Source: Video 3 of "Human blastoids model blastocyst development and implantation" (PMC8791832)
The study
The authors make blastoids, stem-cell models of the human blastocyst, by aggregating naive human pluripotent stem cells in microwells for 96 h. A blastoid is a hollow cyst, 150-250 µm across, with one inner cell cluster. They study how blastoids form and how they behave on cells from the uterine lining.

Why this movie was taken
It is part of the test of blastoids placed on an open-faced endometrial layer, a flat sheet grown from dissociated human endometrial organoids. The layer was hormonally stimulated (oestradiol, then oestradiol, progesterone and cAMP, with or without the Wnt inhibitor XAV939). Live imaging, apparently transmitted light (grey) with GFP (green) overlaid. The blastoids come from GFP-expressing naive stem cells, probably the H9-GFP line, so green marks blastoid-derived cells and not one lineage; the endometrial cells are not described as labelled. Single panel; the first and last frames each show two green structures, and it is unsure whether they are the same field. No clock or scale bar is visible; frame interval not given.

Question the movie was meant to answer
What does a blastoid do over time on a stimulated endometrial layer, and how are its inner cluster and outer wall placed relative to that layer?

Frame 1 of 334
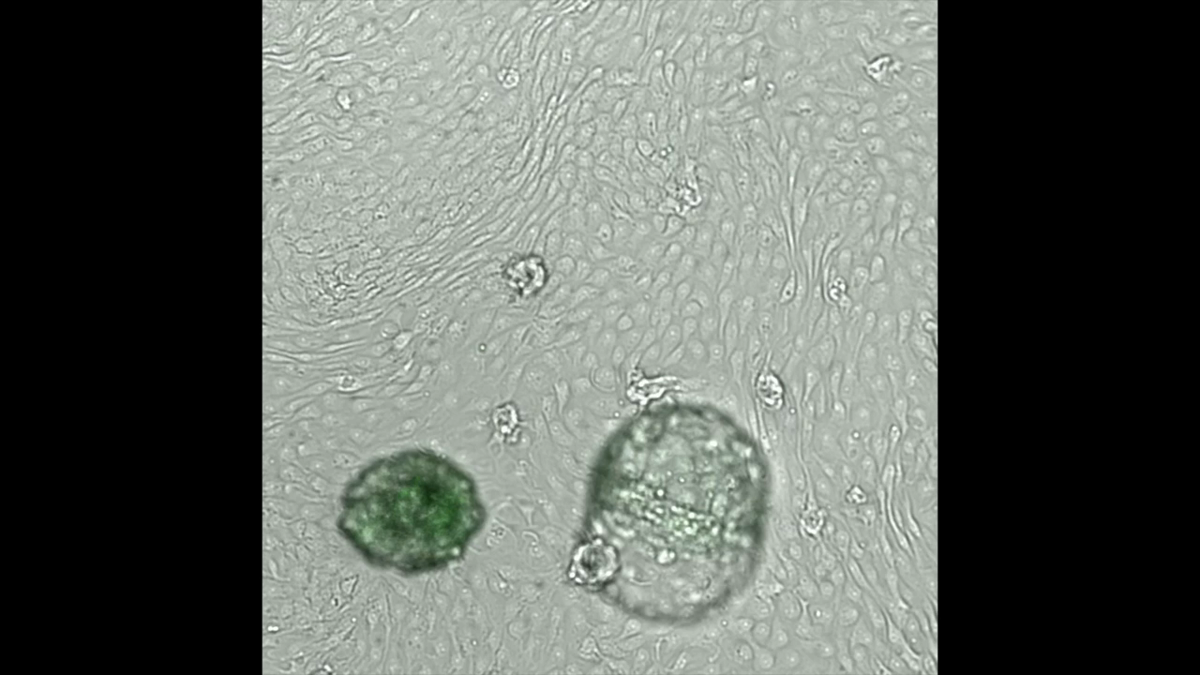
Two partners meet here: blastoids, and a confluent sheet of human endometrial epithelium. In a blastoid, as in a blastocyst, an outer trophectoderm-like epithelium seals and pumps fluid inward, holding a cavity open under pressure, while epiblast-like and primitive-endoderm-like cells gather at one side. The wall over that cluster is the polar side and the rest is mural; human blastocysts are thought to attach mainly by the polar side. In the womb, oestradiol followed by progesterone makes the epithelium receptive, which the hormones given here imitate. The movie tests whether a blastoid holds on, which side faces the sheet, and whether its cells then spread.

At the start, the endometrial cells form a continuous layer, cobblestone in places and drawn into aligned streams in others, with scattered rounded, probably dying or loose, cells on top. Both blastoids are still compact, rounded bodies with no cells spreading from their edges, so they have probably only settled; a still image cannot show whether they adhere. The larger one is translucent, as expected of a fluid-filled cyst, with GFP-bearing cells densest in a band across it. The smaller is opaque with stronger GFP, so it is either collapsed or viewed through its cluster. Neither polar side can be assigned confidently yet.

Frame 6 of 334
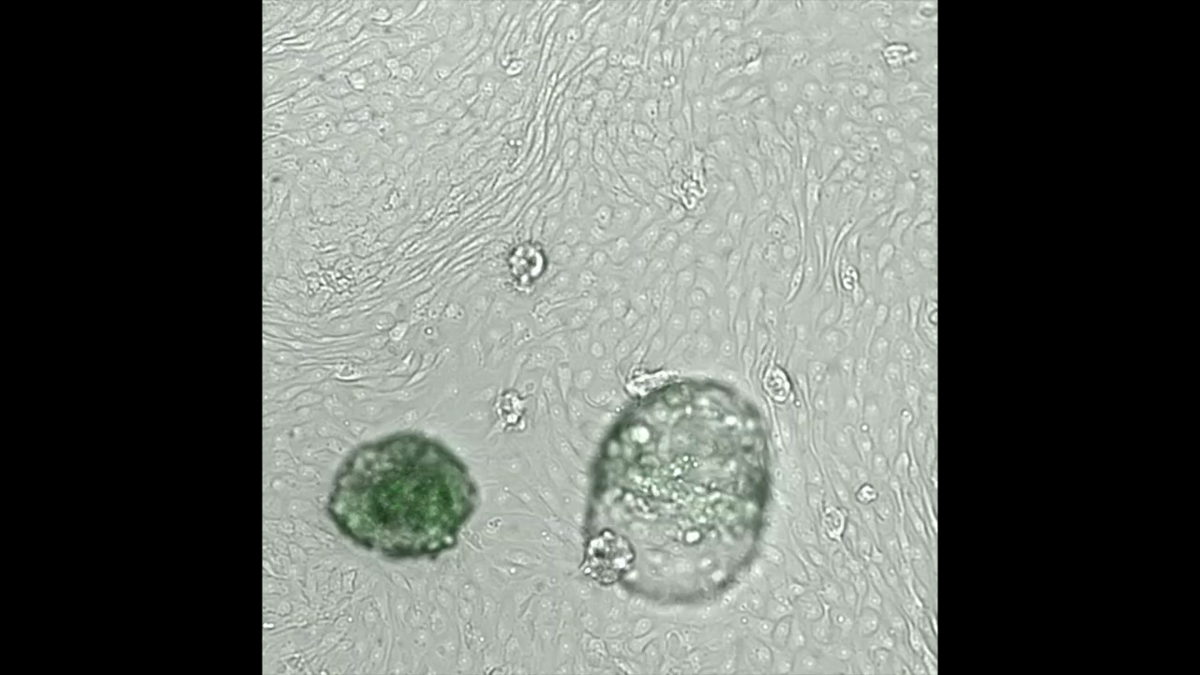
Both blastoids are still loosely held rather than anchored. After allowing for a shift of the whole field, each has moved slightly against nearby cells on the endometrial sheet: the larger one now overlaps more of the elongated cell beside it, and the rounded clump at its flank sits further inside its outline. An attached trophectoderm-like wall should travel with the epithelium beneath it, so this slippage suggests few or weak adhesions, although settling or rocking under medium flow could also produce it.

The larger blastoid keeps its overall size and translucency, so its wall is probably still sealed and its cavity inflated. The GFP-bearing band stays across its middle while the bright cells or vesicles within change arrangement, and the strongest GFP in the smaller blastoid now lies more centrally. Slight rolling, rearranging cells or a focus change could explain both. Neither blastoid sends out cells, and the sheet beneath remains continuous, with only small cell movements.

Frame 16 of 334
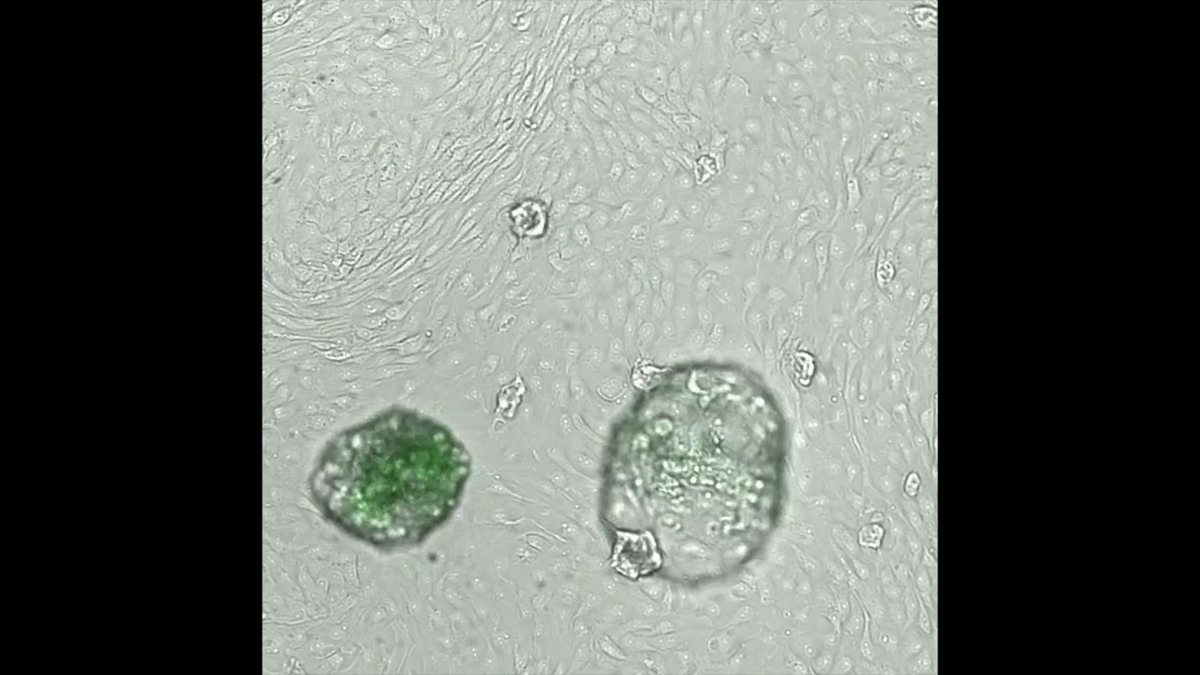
The endometrial sheet is moving as a living tissue: cells beyond the larger blastoid travel outward while those on the far side of the field move another way, so the layer spreads unevenly. This corrects my earlier note. Since the shift is not uniform, slippage against single neighbours is weak evidence for poor adhesion, and both blastoids move roughly with the local flow. The rounded clump still shifts further within the larger blastoid's outline, probably sliding beneath its curved wall, where contact may be incomplete.

The smaller blastoid steadily enlarges by roughly a tenth in diameter, and paler, rounded cells become distinct along one flank while strong GFP gathers opposite. This favours a collapsed cyst beginning to re-inflate; in blastocysts, ion pumping draws water in behind tight junctions. Flattening onto the sheet could also widen it, but no cells spread outward.

The larger blastoid stays inflated, with its GFP-rich band rearranging locally; its polar side remains uncertain.

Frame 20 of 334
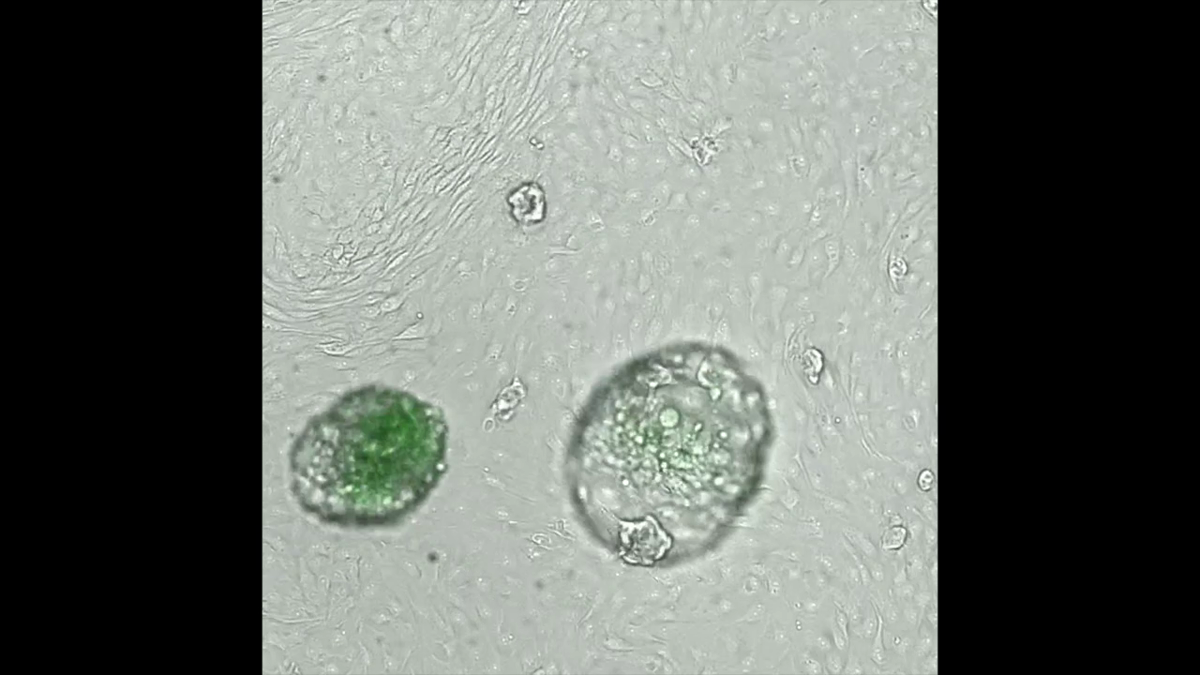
The larger blastoid tips or rolls over the endometrial sheet, so it is not firmly anchored across its whole underside. Mostly in the first half of this interval, its outline swings sideways over two rounded cells at its flanks. Both stay sharp through its translucent wall, so they probably lie beneath it. Yet its sharply focused vesicle drifts with the sheet, so a small area near its base may hold while the dome pivots; rolling without slipping would look similar. This weakens my earlier view that the blastoids simply follow the local flow.

Its outline also becomes broader and rounder, through turning or added fluid, and GFP-bearing cells now appear as a central, granular cluster seen more face-on. The inner cluster may lie on the lower or upper wall, so its polar side remains unassigned.

The smaller blastoid shifts mainly later, without further enlargement. Its clearer division into a GFP-rich side and a paler side fits a cluster beside a small cavity, though rotation could expose the same arrangement. Neither blastoid spreads cells.

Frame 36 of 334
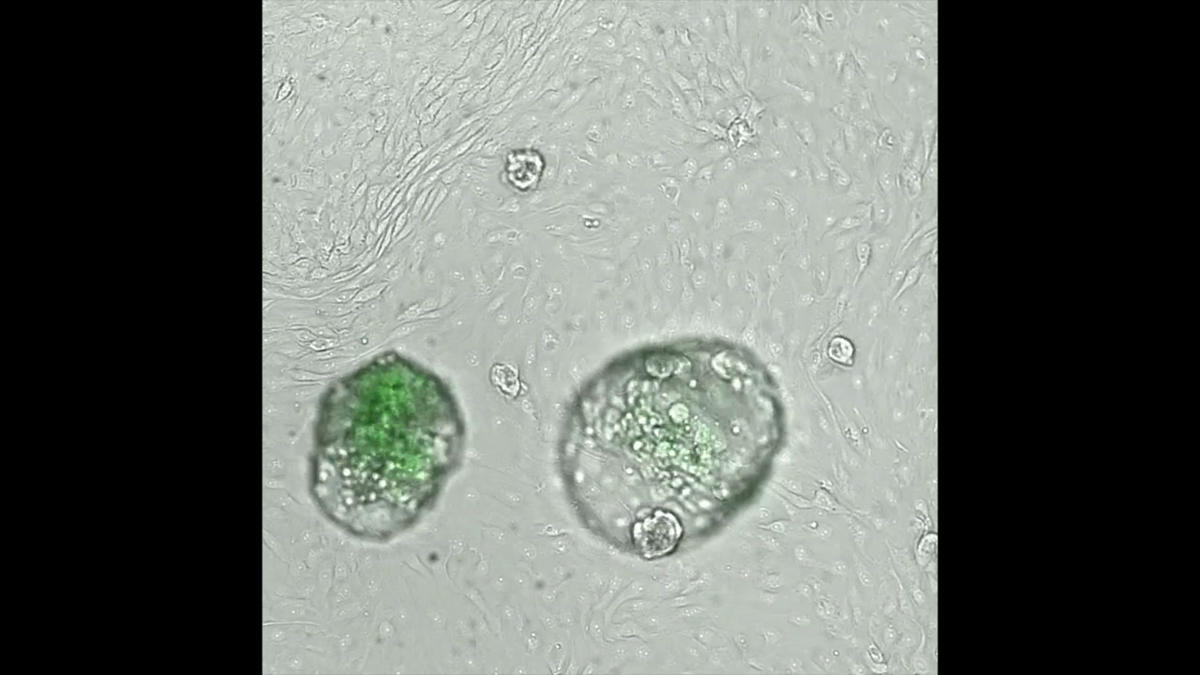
The smaller blastoid turns on the endometrial sheet, so it is not yet held by firm, widespread adhesions. The axis from its pale end to its GFP-rich end swings by roughly 50 degrees, mostly in the first half of the interval, while nearby epithelial cells show no matching rotation. Medium flow, uneven traction from the sheet or the blastoid's own cells could drive this. Because the GFP-rich and paler ends persist through the turn, the asymmetry is probably real, with the axis lying partly along the sheet and neither pole clearly facing it.

This blastoid also lengthens, widens slightly and gains about a quarter in projected area, while a clear pocket emerges at its pale end. That strengthens the case for fluid re-entering a cavity, though tilting or flattening may contribute.

The larger blastoid broadens sideways and gains a little under a tenth in area, so its cavity is probably filling too. Its vesicle and the flank clump drift in step with the stretching sheet, consistent with some basal hold. Neither blastoid spreads cells.

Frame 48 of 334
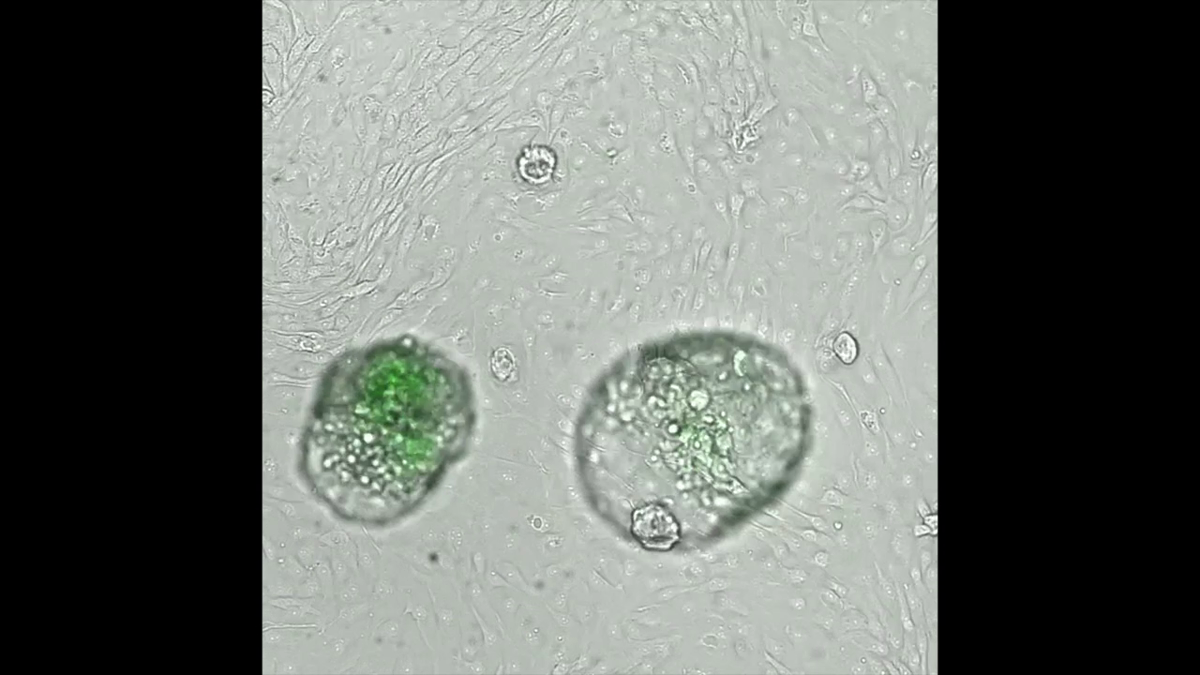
The larger blastoid and the endometrial sheet now appear mechanically linked. From about the middle of the interval, epithelial cells beside it draw out into more distinct thin, straight strands, most clearly along one flattened flank, and others line up radially toward the opposite edge. Tension across adhesions would produce this, although streaming cells held up by an obstacle could align similarly. The clump at its base barely moves while the outline still shifts over it, so any hold is probably local.

This blastoid keeps inflating, gaining about 7% in area along both axes, while its granular GFP-bearing cells narrow into a tighter band. Cell compaction or tilting could do that. Two rounded cells beneath its far edge lose their plump outlines, so they may be flattening under the blastoid, or leaving focus.

The smaller blastoid gains about 12% in area, widening by about 7% and lengthening by about 4%. Growth along both axes favours slow filling over simple flattening, though the clear pocket does not obviously widen. Its axis swings back by roughly 15 degrees, opposite to the earlier turn, so it rocks rather than rotates steadily. No blastoid cells spread outward.

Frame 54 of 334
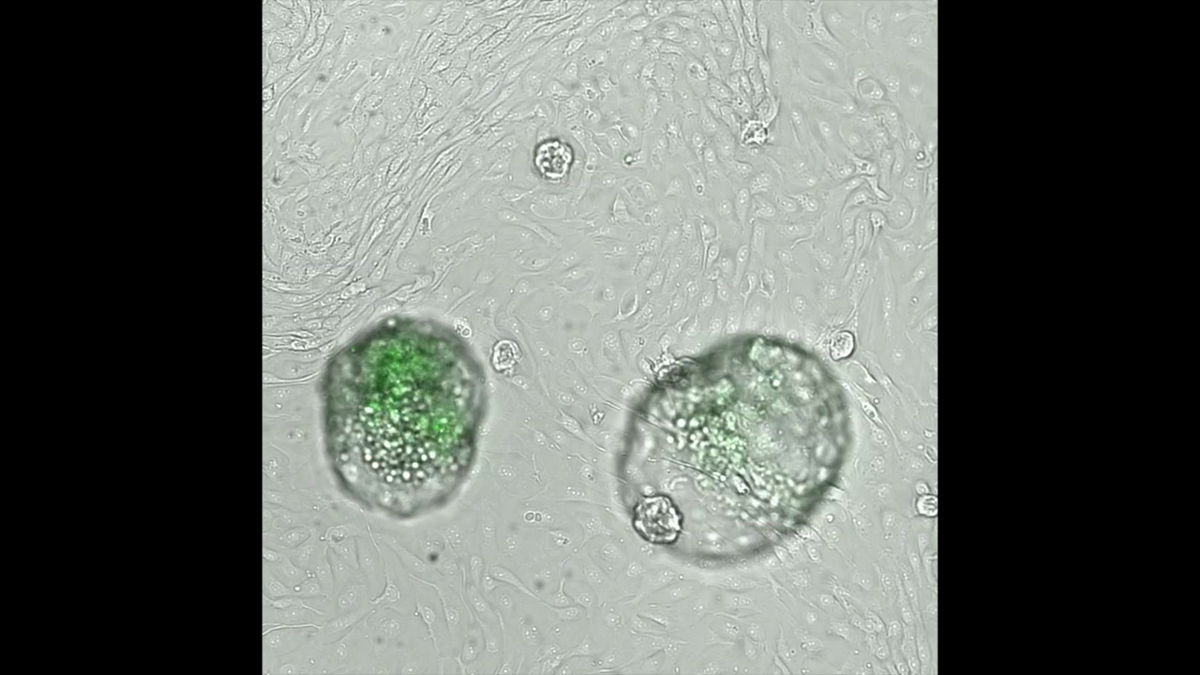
The larger blastoid slips or rolls across the endometrial sheet, mostly in the final step, so any hold is still too small or weak to fix its wall in place. Its outline shifts while the clump at its base barely moves and is left at the rim, and rough, raised cells emerge from beneath the neighbouring edge, so at least some covered cells had not flattened. The flattened flank rounds up, and the straight strands now run beneath the blastoid and out on both sides. This corrects my earlier reading: they are probably a tense band of aligned endometrial cells under it, not cells pulled by that flank. The GFP-bearing cells lie over this band, but their height, and so the polar side, remains unknown.

The smaller blastoid turns modestly, and its notched outline becomes a smooth ovoid. Its GFP-rich and pale ends persist, with rounded cells or vesicles between, which favours a real axis; tension in its wall or tilting could smooth it. Neither blastoid spreads cells.

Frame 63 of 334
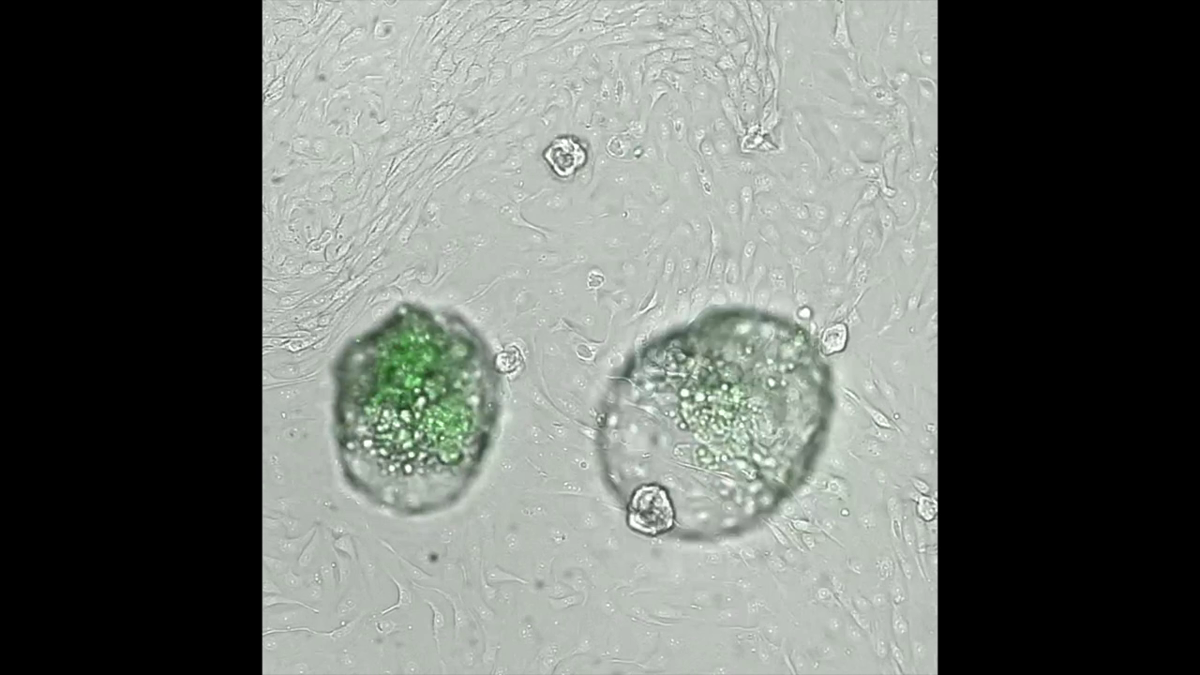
The larger blastoid rocks rather than travels over the endometrial sheet. After easing slightly further off the raised endometrial cells at its edge, it swings back over them quickly late in the interval, while the clump near its base barely moves. This reversal revises my earlier reading of slipping: a dome pivoting over a small hold fits better, though a free blastoid pushed to and fro by the medium could look similar. Elongated cells reappear beyond its opposite edge, and the straight strands beneath become shorter and less distinct, so that band has probably lost some tension or simply left focus.

As it swings, its GFP-bearing band rounds into a more compact cluster. The speed favours tilting over cell rearrangement; its height, and thus the polar side, stays unresolved.

The smaller blastoid shifts toward a neighbouring rounded cell until their outlines meet. Its GFP-rich end becomes peaked, while the clear pocket at its pale end widens and the whole body gains about 6% in area. Continued slow filling explains both, with turning or inner-cell compaction perhaps helping. The larger one also gains a few per cent. Neither blastoid spreads cells.

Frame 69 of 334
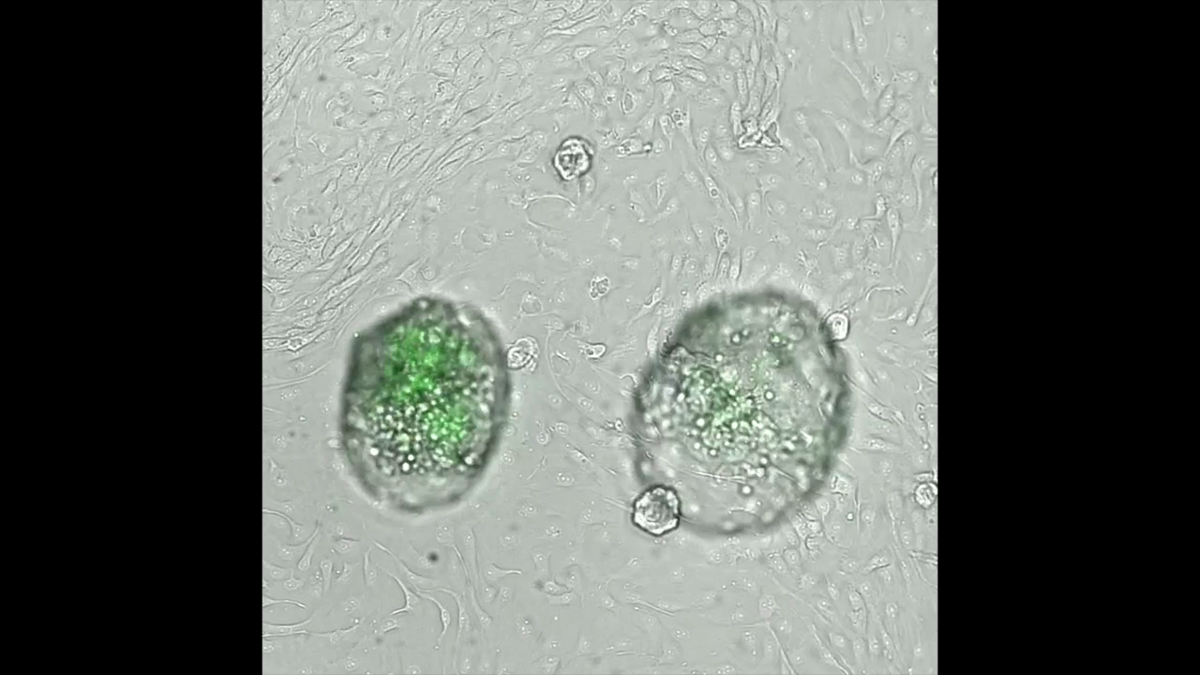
The larger blastoid swings back across the endometrial sheet, a second reversal that strengthens the case for a dome rocking on a small hold. Its wall shifts toward the raised endometrial cells, leaving them just beneath its edge, and moves against and partly over the rounded cell at its opposite flank, mainly in one early step. Medium flow could drive this, since nearby epithelial cells do not jump with it.

The main granular GFP-bearing cluster travels much less than the wall, and its granules are sharp in the same focus as the strands beneath. Both hint that the inner cells sit low, near the sheet, but the granules also rearrange, so polar contact remains tentative. The long axis changes direction while length, width and area stay nearly constant, as expected of a sealed dome tilting. The strands are again distinct, so their earlier fading was probably optical rather than lost tension.

The smaller blastoid drifts with its neighbouring rounded cell, keeps its axis and enlarges by a few per cent. Its peaked GFP-rich end rounds off, so that peak was transient. Neither blastoid spreads cells.

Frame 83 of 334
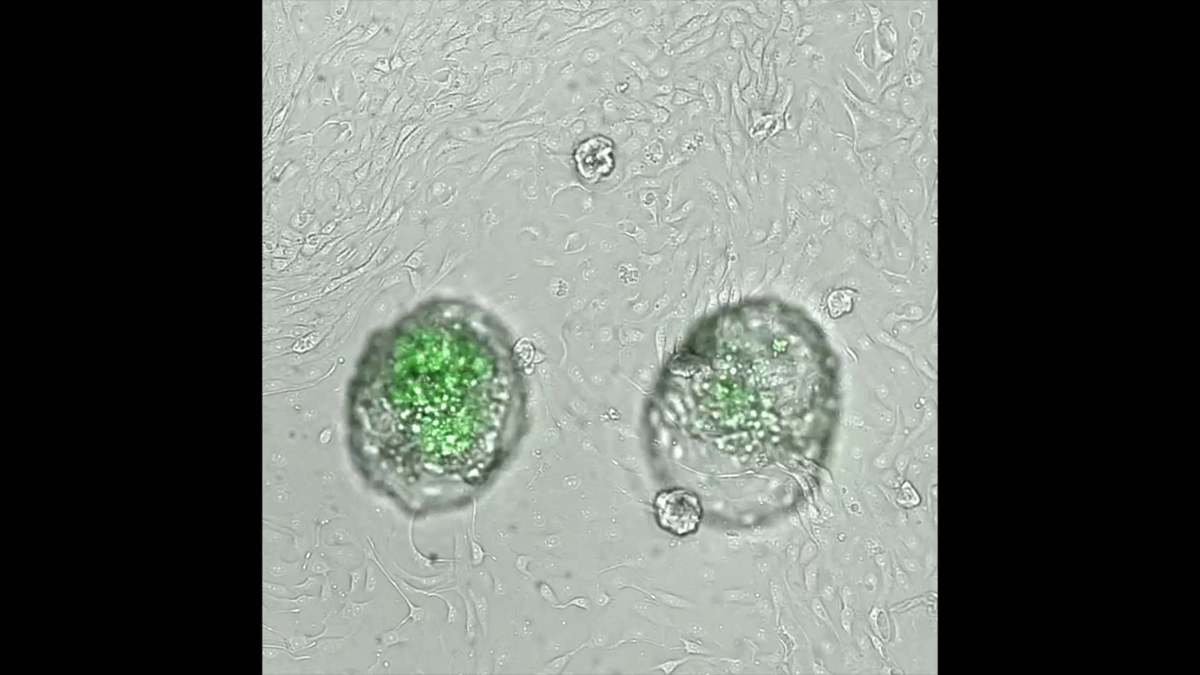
The larger blastoid partly deflates, suddenly. It first enlarges by about 6%, as expected if fluid kept accumulating, then in the final step shrinks by about a tenth along both axes, losing roughly a fifth of its projected area as its wall darkens. Shrinkage in both directions favours a brief leak through the wall or a wall contraction over tilting alone; in other work, human blastocysts collapse and usually re-expand, for reasons still unclear (PMC10546075). The wall withdraws from the rounded cell at its upper flank, while the clump near its base stays at the rim and the granular GFP-bearing cluster moves little, which fits a local hold near the sheet without settling polar contact. Before this, endometrial cells along the lower edge fan into taut, radial strands, so traction probably builds there.

The smaller blastoid gradually widens by about 7% without shortening. Its wall now stands apart from a more compact GFP-rich cluster, favouring re-inflation over flattening. Thin endometrial processes reach its pale end, where the outline becomes pointed, so contact there may be forming. Neither blastoid spreads cells.

